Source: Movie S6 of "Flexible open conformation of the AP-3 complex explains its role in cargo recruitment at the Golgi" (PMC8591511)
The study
The authors purify the full-length AP-3 complex from budding yeast, examine its structure by cryo-EM, and use reconstituted membranes to test what influences its binding to membranes (lipids, the small GTPase Arf1, cargo proteins).

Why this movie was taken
It is one of a set of single-molecule recordings under different membrane conditions. There are no cells: the field is a flat artificial lipid bilayer on a polymer support, made from a Golgi-mimicking lipid mix (the methods list 1 mol% PI4P) and incubated with activated Arf1 (the related figure lists Arf1, its exchange factor Sec7ΔC and GTPγS). According to the caption, no cargo was added. AP-3 carries GFP on its Apl6 subunit and is tagged with a far-red dye-labelled anti-GFP nanobody (Dy647 in the figure legend; Atto647 in a related movie caption). Single grey channel, TIRF microscopy, which detects fluorescence close to the surface; bright signal reports labelled AP-3. Scale bar 5 µm. Frame interval and duration are not stated for this movie.

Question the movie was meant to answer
How does AP-3 associate with this membrane when Arf1 is present, and how does it move there?

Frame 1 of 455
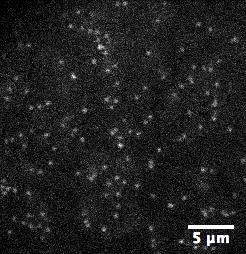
AP-3 is sitting on the Golgi-like bilayer as sparse, separate particles, so some of it is at the membrane without any cargo. About 130 distinct spots are scattered across a field about 27 µm wide, with no continuous coat.

In yeast, this four-subunit adaptor (Apl5, Apl6, Apm3, Aps3) sorts cargo from the Golgi directly to the vacuole, reading short tyrosine- or dileucine-based signals in cargo tails. Related adaptors such as AP-1 are recruited by Arf1-GTP, whose myristoylated N-terminal helix anchors it in the membrane, while lipid and cargo contacts add grip. Here Sec7ΔC loads Arf1 with GTPγS, which resists hydrolysis and should keep Arf1 active, and PI4P supplies a Golgi lipid cue. The test is whether these weak contacts hold AP-3, for how long, and whether it slides with the fluid bilayer.

Most spots are of similar, modest brightness, consistent with single labelled complexes. The few brighter ones and tight groups could be neighbours, small oligomers or aggregates. Some spots are compact, while others are blurred or elongated, perhaps because those complexes moved during the exposure, though close pairs would look similar. One frame cannot separate brief landings from stable binding, or mobile complexes from stuck ones.

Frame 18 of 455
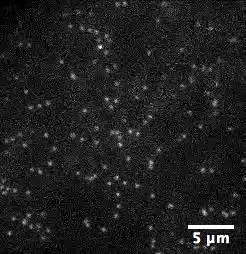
Most AP-3 complexes are holding their places on the bilayer. Rows, triangles and pairs of spots keep the same arrangement throughout, with no clear drift or wandering. A complex riding only on freely diffusing lipids or Arf1 should roam, so this large class is probably restrained, perhaps by several membrane contacts, membrane defects or sticking to the polymer support. The frames cannot tell which of these applies, and with no known frame interval, very slow diffusion remains possible.

A smaller population turns over. Two faint, blurred spots left of centre are lost within the first few frames, while one near the centre appears early and stays at the same site, fluctuating in brightness. Hazy patches come and go between frames, as expected for AP-3 moving quickly on the membrane or just above it. Some losses could be dye blinking or bleaching rather than release.

Several elongated spots from the first frame keep their shape and orientation, so those are more likely close neighbours than complexes blurred by motion.

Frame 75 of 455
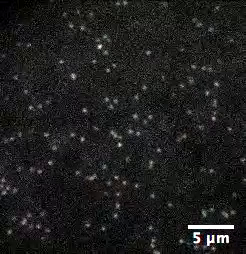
AP-3 is exchanging slowly on the bilayer while most complexes stay anchored. The triangle near the centre, the bright complex above it and most of the surrounding pattern keep their positions, so the restrained class persists well beyond the opening frames.

Against that fixed pattern, individual complexes change abruptly. One above the central triangle stays put until about frame 50, then vanishes without a trail. To the right of and below the triangle, another appears at frame 40 at a previously empty site and stays there, just as a complex about 1.3 µm away goes dark. That could be one AP-3 letting go and being caught again nearby, or an unrelated loss and arrival, because nothing is seen in between. At right, the foot of the short column lights at about frame 57, but that site was already occupied until about frame 10, so rebinding or dye recovery is as likely as a new arrival. AP-3 therefore seems to be held almost at once where it appears, probably after capture from solution, although a fast approach along the membrane could be missed.

In the row near the top, one member is lost by about frame 37, while another goes dark, returns and goes dark again. Such gaps suggest dye blinking, so losses alone cannot give a release rate. Whether Arf1-GTP, PI4P or nonspecific sticking holds these complexes remains open.

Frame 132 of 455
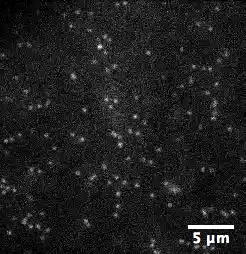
AP-3 continues to exchange one complex at a time, while most sites stay occupied and fixed. Below and right of the central triangle, a small group rearranges within one frame. A complex that landed there at frame 76 is gone after 80, and an older one in a tight pair also goes dark. At 81 a new complex is lit about 1 to 1.3 µm from both and then keeps its spacing from the surviving neighbour. This could be a short hop by one of the two, or a coincidence of losses with a new capture. On the right, the brighter member of a close pair persists until about 127, then disappears in place.

In the top row, a faint member flickers at a site that was lit earlier, beside a brighter complex that is lost at about 91, so blinking at an old site fits better than a replacement. One triangle member fades and returns at the same site, probably through dye behaviour too.

Larger, blurred signals appear only briefly. A strong one passes the upper right edge between about 89 and 94, another touches the right edge at 97 to 98, and an irregular patch lies below and right of centre at the end. They look unlike single anchored complexes and are probably AP-3 or nanobody aggregates, or loose liposomes, passing near the surface. There is no sign that AP-3 is assembling into a coat.

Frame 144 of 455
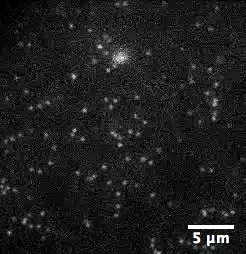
The fixed AP-3 population stays as it was, while a much larger labelled object reaches the surface beside the upper cluster. At the end of the interval it appears as a bright, soft-edged glow nearly 2 µm across, with no sign of it or of gradual build-up two frames earlier. A coat growing complex by complex would brighten progressively, so this is more likely a preformed AP-3 or nanobody aggregate, or a loose liposome carrying many AP-3 complexes, arriving from solution. The irregular patch from the previous interval was gone within two frames, which supports a brief visit.

The central triangle and most other sites persist without drifting, but one complex moves. On the right, just below and left of the short column, an AP-3 that had held its site since frame 1 shifts by about half a micrometre between frames 138 and 141, while the neighbours around it stay put. Restraint on this bilayer is therefore not always permanent, and a complex can slip or be handed to a nearby anchor.

Left of centre, a new complex appears next to an existing one at the end, consistent with direct capture. Between the paired spots at upper right, one signal disappears, returns and disappears again at the same site, so dye blinking or rebinding still obscures true release.

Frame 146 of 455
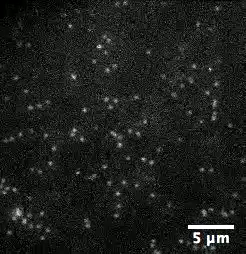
The large AP-3-bearing object leaves the membrane almost at once, without seeding a patch. One frame after its peak only a faint haze remains beside the upper cluster, and by the next that too is gone. The complexes around it are still in place, including one at the edge of the former glow. This supports a brief visit by an aggregate or liposome that moved out of the thin TIRF layer. Bleaching is less likely, since the neighbouring complexes keep their signal.

A second bright, soft-edged body then appears within a single frame beside the lower-left cluster. It is probably a separate arrival, because the first would have had to travel about 20 µm in two frames, though free movement through solution cannot be excluded.

Among single complexes, the one below and right of the central triangle goes dark at the last frame, while its neighbour farther right, long present but dim, is still at its site. One frame cannot show whether the loss is release, bleaching or a blink. The anchored majority does not move.

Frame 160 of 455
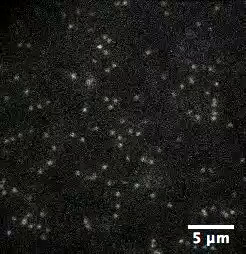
AP-3 is still turning over one complex at a time among anchored neighbours. The second large body has gone, first breaking into a speckled haze and then clearing within about five frames. The complexes beneath and beside it remain, so it left no coat or lasting cluster, as expected for an aggregate or loose liposome passing the surface. A similar soft object appears beside the bright complex below the upper cluster only at the end.

Some single complexes are short-lived. The one that joined a neighbour left of centre just before the first large arrival is gone by about frame 149, while its older partner stays. AP-3 may therefore have both brief and long-lived attachments, though blinking and bleaching also shorten apparent stays.

The complex lost below and right of the central triangle does not return to its site. Three frames later, at 149, another lights about 1.3 µm to the left, where AP-3 had been seen in the opening frames. Local recapture, fresh binding at a favoured site or dye recovery would all fit.

The complex near the short column on the right keeps creeping the same way and is about 1.3 µm from its original site by frame 160, with no change in brightness. This is genuine lateral movement of a membrane-held AP-3, but it is the exception, because its neighbours do not drift.

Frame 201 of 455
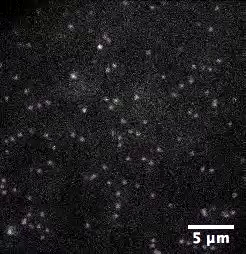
AP-3 is exchanging at scattered sites while the anchored population persists and does not drift. In the upper cluster, the complex below the bright one holds its site through frame 181 and is gone by 187. Another just below and left fades over the same period, while the bright complex remains. Losses next to persisting neighbours argue against a general change in focus or illumination, and fit individual release or bleaching. The complex that had been creeping on the right settles by about 165 and stays at its new site through 201, so it has been caught again.

Gains are local. Below and right of the central triangle, a complex appears at about 175 at a dark site and flickers in place through 201. It shows no visible path along the bilayer, so direct capture from solution still fits best, though recovery from a dark dye state is possible.

Large soft bodies remain brief visitors. A compact one flashes below the central group for a single frame at 161, the one beside the upper cluster is gone by 167, and another, right of centre at 174, has cleared by 181. A new one covers a site at lower left at the end. None of the departed bodies leaves an AP-3 patch.

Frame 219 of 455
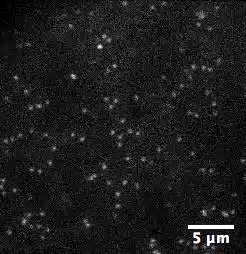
AP-3 continues to bind and leave site by site, with no visible travel along the bilayer in this interval. The complex right of the one just below the central triangle stays fixed through frame 213 and is gone by 216, while its neighbours remain. Farther down, an isolated complex is lost by 210. Release or bleaching could explain either loss.

Gains are also fixed in place. At lower left of centre, the second member of a close pair lights again at about 207 and both remain resolved at the end. That site had been lit from the start of the recording until shortly before frame 200, so a dark dye state or rebinding at the same spot is more likely than a new partner. Below the triangle, a weak signal strengthens over several frames at the same site. That could be dye recovery or a second complex binding within the same spot, so brightness alone does not count complexes.

Another large soft body sits beside a complex right of centre at 210 and 213, then clears by 216, and that complex survives. The lower-left body has also left, exposing a fixed complex. These visits still seed no coat. A new body appears at upper right at the end.

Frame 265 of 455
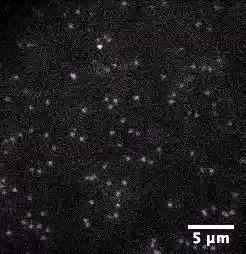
AP-3 keeps exchanging on an otherwise fixed pattern, while a very bright labelled body works its way over the upper right corner. It flashes there at frame 238, returns as a haze at 244, is compact and intense from 245 to 248, shifting by up to about 3 µm between frames, and is gone at 249. An aggregate or AP-3-carrying liposome dipping close to the bilayer would do this. The single complexes near its path remain and it leaves no patch, so Arf1 and lipid alone still show no visible coat assembly here.

New complexes are held where they appear, for example above right of the central triangle from 238 onward. Below left of the column under the triangle, a complex sits at one site from 238 to 242, nothing is clear at 243, and from 244 a complex is held about 0.7 µm away. A short shift followed by capture fits, though two separate landings are possible. An isolated complex at lower right, present since the start but dim near 219, merely recovers its brightness.

Losses are local. One of two stacked complexes below the triangle is gone by 227 while its partner stays, and the middle member of the row at left disappears by about 265. At right, one half of a long-standing close pair goes dark at about 258 while the other half stays, through release, bleaching or a dark dye state.

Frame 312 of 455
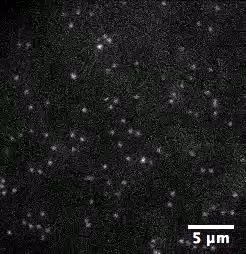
AP-3 keeps binding and leaving at single sites, and new complexes again settle where they first appear. Below the pair left of centre, a complex appears at about frame 271 and is at the same site at 312. Another joins above an isolated one at lower right by 304 and remains. At right, the spot that lost one half of its pair becomes two-lobed again from about 287. The returning lobe lies about half a micrometre from its partner, exactly where it was before, so a long dark dye state or rebinding at the same anchor is more likely than new pairing.

Losses are also local. In the column well below the central triangle, the upper complex lasts through 304 but is only faint at 312, and the one beneath it is lost; release, bleaching and a dark dye state all remain possible. A complex right of and below the triangle brightens sharply only at 312, too late to judge as binding.

A blurred signal right of centre around 289 to 296 clears by 304, leaving nothing behind. The triangle and most other sites do not drift, so Arf1-dependent binding, if that is what holds them, shows no clear lateral mobility in this interval.

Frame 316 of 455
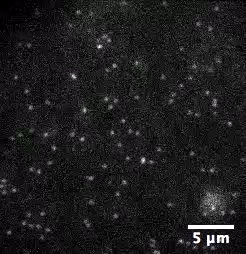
AP-3 exchanges at a few sites over these four frames, while another large labelled body reaches the membrane at lower right. The body is absent at frame 315 and about 3 µm wide at 316, too sudden for a coat built complex by complex, so it is probably an aggregate or loose liposome arriving from solution. Fixed complexes remain visible at its lower edge, and the brightest point inside it coincides with a complex already there, so that peak need not be new assembly.

The complex that had joined an isolated one at lower right by 304 is gone at 313 and stays dark, while its partner persists. This is probably a brief attachment, though bleaching could also end it. Above right of the central triangle, a dim signal becomes clear from 314 at a site that has long been lit, so a dye fluctuation is more likely than new binding.

The complex that brightened at 312 stays bright and fixed through 316, so that was not a one-frame flash; a second complex at the same spot or a dye change could explain it. The anchored majority still does not travel.

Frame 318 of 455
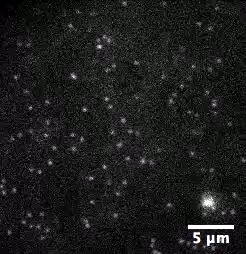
The large labelled body is probably moving up and down just above the bilayer. It fades from a broad glow to a low, shifted haze at frame 317, then is compact and much brighter at 318, close to its earlier site. TIRF excitation falls off steeply with height, so a liposome or aggregate dipping closer would sharpen and brighten this way, whereas a growing coat would not disperse and re-form. A second arrival is possible. Nearby complexes stay in place, and whether the body has attached is not yet clear.

The complex that brightened at 312 drops abruptly to ordinary brightness at 317 and keeps its site. A second complex may have shared the spot briefly and left or bleached, though a dye change fits too.

The triangle's right-hand member is dark at 317 and 318, through release, bleaching or blinking. Left of centre, a signal appears at 317 at a dark site and is at the same place at 318, consistent with direct capture, but two frames cannot establish stable binding.

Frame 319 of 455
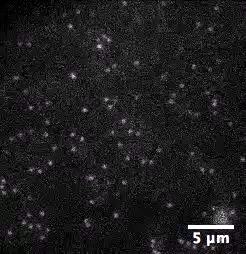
The large labelled body has not attached to the bilayer: within one frame its glow shifts about 2 µm toward the lower right and becomes dimmer and more diffuse. A liposome or aggregate drifting sideways while rising in the evanescent field would do this, which supports the earlier reading of vertical motion, though a second body cannot be excluded. Its brightest site at 318 is now empty, so the close approach left no AP-3 patch. Two single complexes at its former lower edge stay exactly where they were, so the body moves independently of membrane-held AP-3.

The triangle's right-hand member is faintly visible again at its old site, so its absence at 317 and 318 was more likely blinking than release, although rebinding is possible. Above the body, a weak signal beside an existing complex becomes clear, and a complex well below the triangle nearly disappears, but one frame cannot establish binding or loss. Elsewhere the anchored pattern holds.

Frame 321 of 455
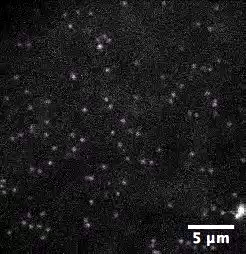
The large labelled body comes close to the bilayer again and moves along it, still independently of membrane-held AP-3. At frame 320 its diffuse glow sharpens and brightens at almost the same place, then by 321 the body is compact, irregular and about 2 µm farther right. This supports a liposome or aggregate dipping in and out of the evanescent field. It may be skimming or rolling on the membrane, though two frames cannot show contact.

A single complex is visible again where the body had been, with a faint streak toward it. That complex was already at this site before the body covered it, so the body has uncovered it rather than left it behind, and there is no patch.

Elsewhere, a new signal left of centre lights at 320 and holds its site at 321, consistent with direct capture. Another lights at the left edge, but that site was lit for most of the earlier movie, so rebinding or dye recovery is likely. The triangle's right-hand member is dark again, so its brief return leaves blinking and rebinding both open. Most other complexes stay anchored.

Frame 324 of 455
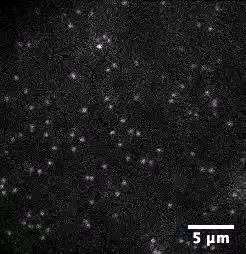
The large labelled body moves off the field without anchoring. It slips farther outward at 322 and is gone at 323, moving independently of the membrane-held AP-3. A diffuse haze just above its exit point at 324 could be the same body returning higher in the evanescent field, or another one.

Of two long-standing complexes that the body passed over, the inner one goes dark at 322, while the one about 1 µm farther out, hidden under the body at 321, is back in view at its old site through 324. The passage therefore neither dragged nor deposited AP-3 that can be seen, and the single loss could be release, perhaps helped by contact with the body, or bleaching.

Elsewhere, the elongated spot below left of centre separates into two points, supporting two anchored neighbours. A signal at the triangle's right side becomes clear again, through blinking or rebinding. A new one appears below the upper cluster only at 324, too late to judge as binding. Most other complexes stay in place.

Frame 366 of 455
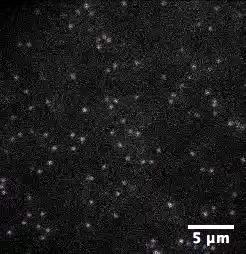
AP-3 keeps exchanging complex by complex, and the anchored pattern still does not drift. At the left edge, a complex appears at a dark site at about 328 and holds it through 366, with no path along the bilayer, so direct capture fits. At lower right, another lands at 328 about half a micrometre from an existing complex but is gone by about 339, a much briefer stay. The central triangle's right-hand member is lit again from about 325 and the trio is then stable, so its recent absence was a blink or a rapid rebinding at the same place.

The long-standing bright complex of the upper cluster stays bright through about 361, then drops in one step to roughly half and holds that level to 366 without moving. It probably carried several labels or held more than one AP-3, some of which left or bleached.

Right of and below the triangle, a complex almost disappears at 331 and 338, then is back at the same site from 345, so blinking or rebinding again mimics release.

The haze at the right edge sharpens at 325 into the brightest labelled body of this interval and is gone at 326, leaving the complex beneath it in place. It behaves like an aggregate or liposome dipping to the surface once more. A granular patch beside a complex at the right appears only at 366.

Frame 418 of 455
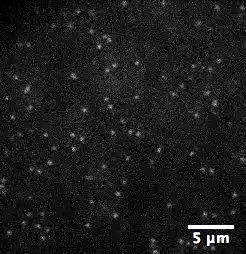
AP-3 keeps leaving and joining at single sites, with little lateral travel, even late in the recording. The central triangle holds its shape through frame 400, then loses its right-hand member in one step at about 401 and stays a pair. Of the side-by-side pair below and right of the triangle, the left complex is gone by 401 while its partner stays. Two more long-lived complexes, one at left and one at right, also go dark between about 398 and 406. Local losses like these fit release or bleaching, not a general change in the membrane or focus.

One complex below the triangle flickers around 375 to 400, then is dark from about 408, so unstable signal preceded its apparent loss. At left, a single spot becomes brighter and elongated by 401 and stays so through 418, probably because a second AP-3 bound right beside it. At lower right, a signal near the surviving neighbours gives way at about 399 to one about half a micrometre off, a short shift or a separate landing. The bright complex farther left dims to ordinary level without moving, perhaps through loss of a label or partner.

The granular patch at the right clears by 375 and left no coat.

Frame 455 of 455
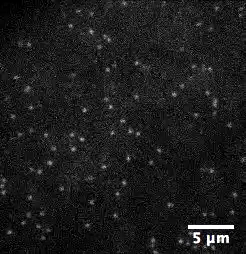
AP-3 ends the recording much as it began, as sparse complexes held at fixed sites and exchanging slowly, though fewer of them are lit. Toward lower left, a complex appears at about frame 425 at an empty site and is there at 455. At right, a dim signal just beneath the two-lobed spot is clear by 424, but that site has been lit on and off for the whole recording, so blinking or rebinding still blurs true residence times. An isolated complex right of centre holds through 437, then is dark from 438 onward, through release or bleaching. The two-lobed spot has kept its shape, supporting two complexes bound side by side.

A last large labelled body brightens near the lower edge at 451, moves about 2 µm by 452 and is gone at 453, leaving the complex beside it in place.

Across the movie, AP-3 reaches this Arf1-containing membrane without added cargo, apparently mostly from solution, with only rare short lateral shifts and no coat assembly. Whether Arf1, PI4P or surface sticking holds it needs comparison with other membranes.

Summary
AP-3 sorts cargo from the yeast Golgi to the vacuole. Here it meets a Golgi-like bilayer carrying PI4P and activated Arf1, without cargo. It binds as sparse single complexes, about 130 sites at frame 1 and about 95 by 455, through net release, bleaching or both. The frame interval is not given, so times are frame numbers. A companion recording with the same number of frames is described as lasting 15 s, so each frame may be about 33 ms.

Most complexes stay fixed. More than 80 of the opening sites are lit at both ends, including two members of the central triangle, and a typical complex ends within about 0.05 µm of where it began. Others turn over singly and are held where they appear. Roughly a third of light-up events fall on sites that had been lit before (57, 207, 287, 325), so blinking or rebinding mimics exchange.

Large labelled bodies, probably aggregates or loose liposomes, visit briefly, notably at 89 to 94, 144 to 146, 161, 238 to 248, 316 to 325 and 451 to 452. None leaves a patch, and AP-3 forms no coat.

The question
On movement, the answer is fairly clear: membrane-held AP-3 is almost all immobile. One complex clearly moves, creeping about 1.3 µm on the right between frames 138 and 162 before it is held again. A few others shift by 0.5 to 0.7 µm (242 to 244, 398 to 400), and some losses coincide with gains 1 to 1.4 µm away (40, 81, 146 to 149), which could be short hops or chance. In other supported bilayers a lipid dye diffuses at 2 to 3 µm² per second (PMC4704007), and in the companion Vam3 recording on this lipid mix many molecules roam visibly. The AP-3 hold is therefore probably tighter than a single fluid anchor, although preparations differ. Excursions too fast to record cannot be excluded.

On association, AP-3 reaches this membrane without added cargo, mostly by apparent direct capture, with brief and long stays. In the companion movie of the same lipid mix without Arf1, only about 3 to 10 fixed spots are visible in a similar field. This strongly suggests that Arf1 raises binding, and liposome work found that PI4P and Arf-GTP together stimulate AP-3 binding (PMC8801477). It is not proof, because those movies are separate preparations with different display contrast, and sticking to the polymer could still contribute to the immobility.

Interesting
1. Some sites darken and light up again (207, 287, 317 to 325, 345). They may be preferred docking spots, such as Arf1 clusters or membrane defects. I think blinking is at least as likely. Two-colour AP-3 would separate them: a different colour returning means a new complex. Labelled Arf1 and lipid photobleaching recovery would test for clusters and defects.

2. Some bright complexes drop in one step without moving (317, 362), and a two-lobed spot forms beside an existing complex at left (by 401). AP-3 might pair on the membrane through Arf1; in coats of mammalian AP3 formed with cargo and PI(3,5)P2, ARF1 dimers link neighbouring complexes (PMC13178560). My confidence is low, because several labels or chance neighbours also fit. Step-counting with calibrated labels, and comparing pair spacing with random placement, would test this.

3. One complex crept over a micrometre while its neighbours stayed still. It may have been held by fewer contacts, or passed between anchors. I am confident that it moved, but not of the reason. Varying Arf1 density and tracking labelled Arf1 with AP-3 would show whether fewer anchors free the adaptor.

4. Large labelled bodies arrive repeatedly and leave without seeding a coat. They may be AP-3 aggregates or liposomes carrying AP-3. I am confident that they are transient, but not of their identity. A lipid dye, a nanobody-only control and centrifugation before imaging would distinguish them.

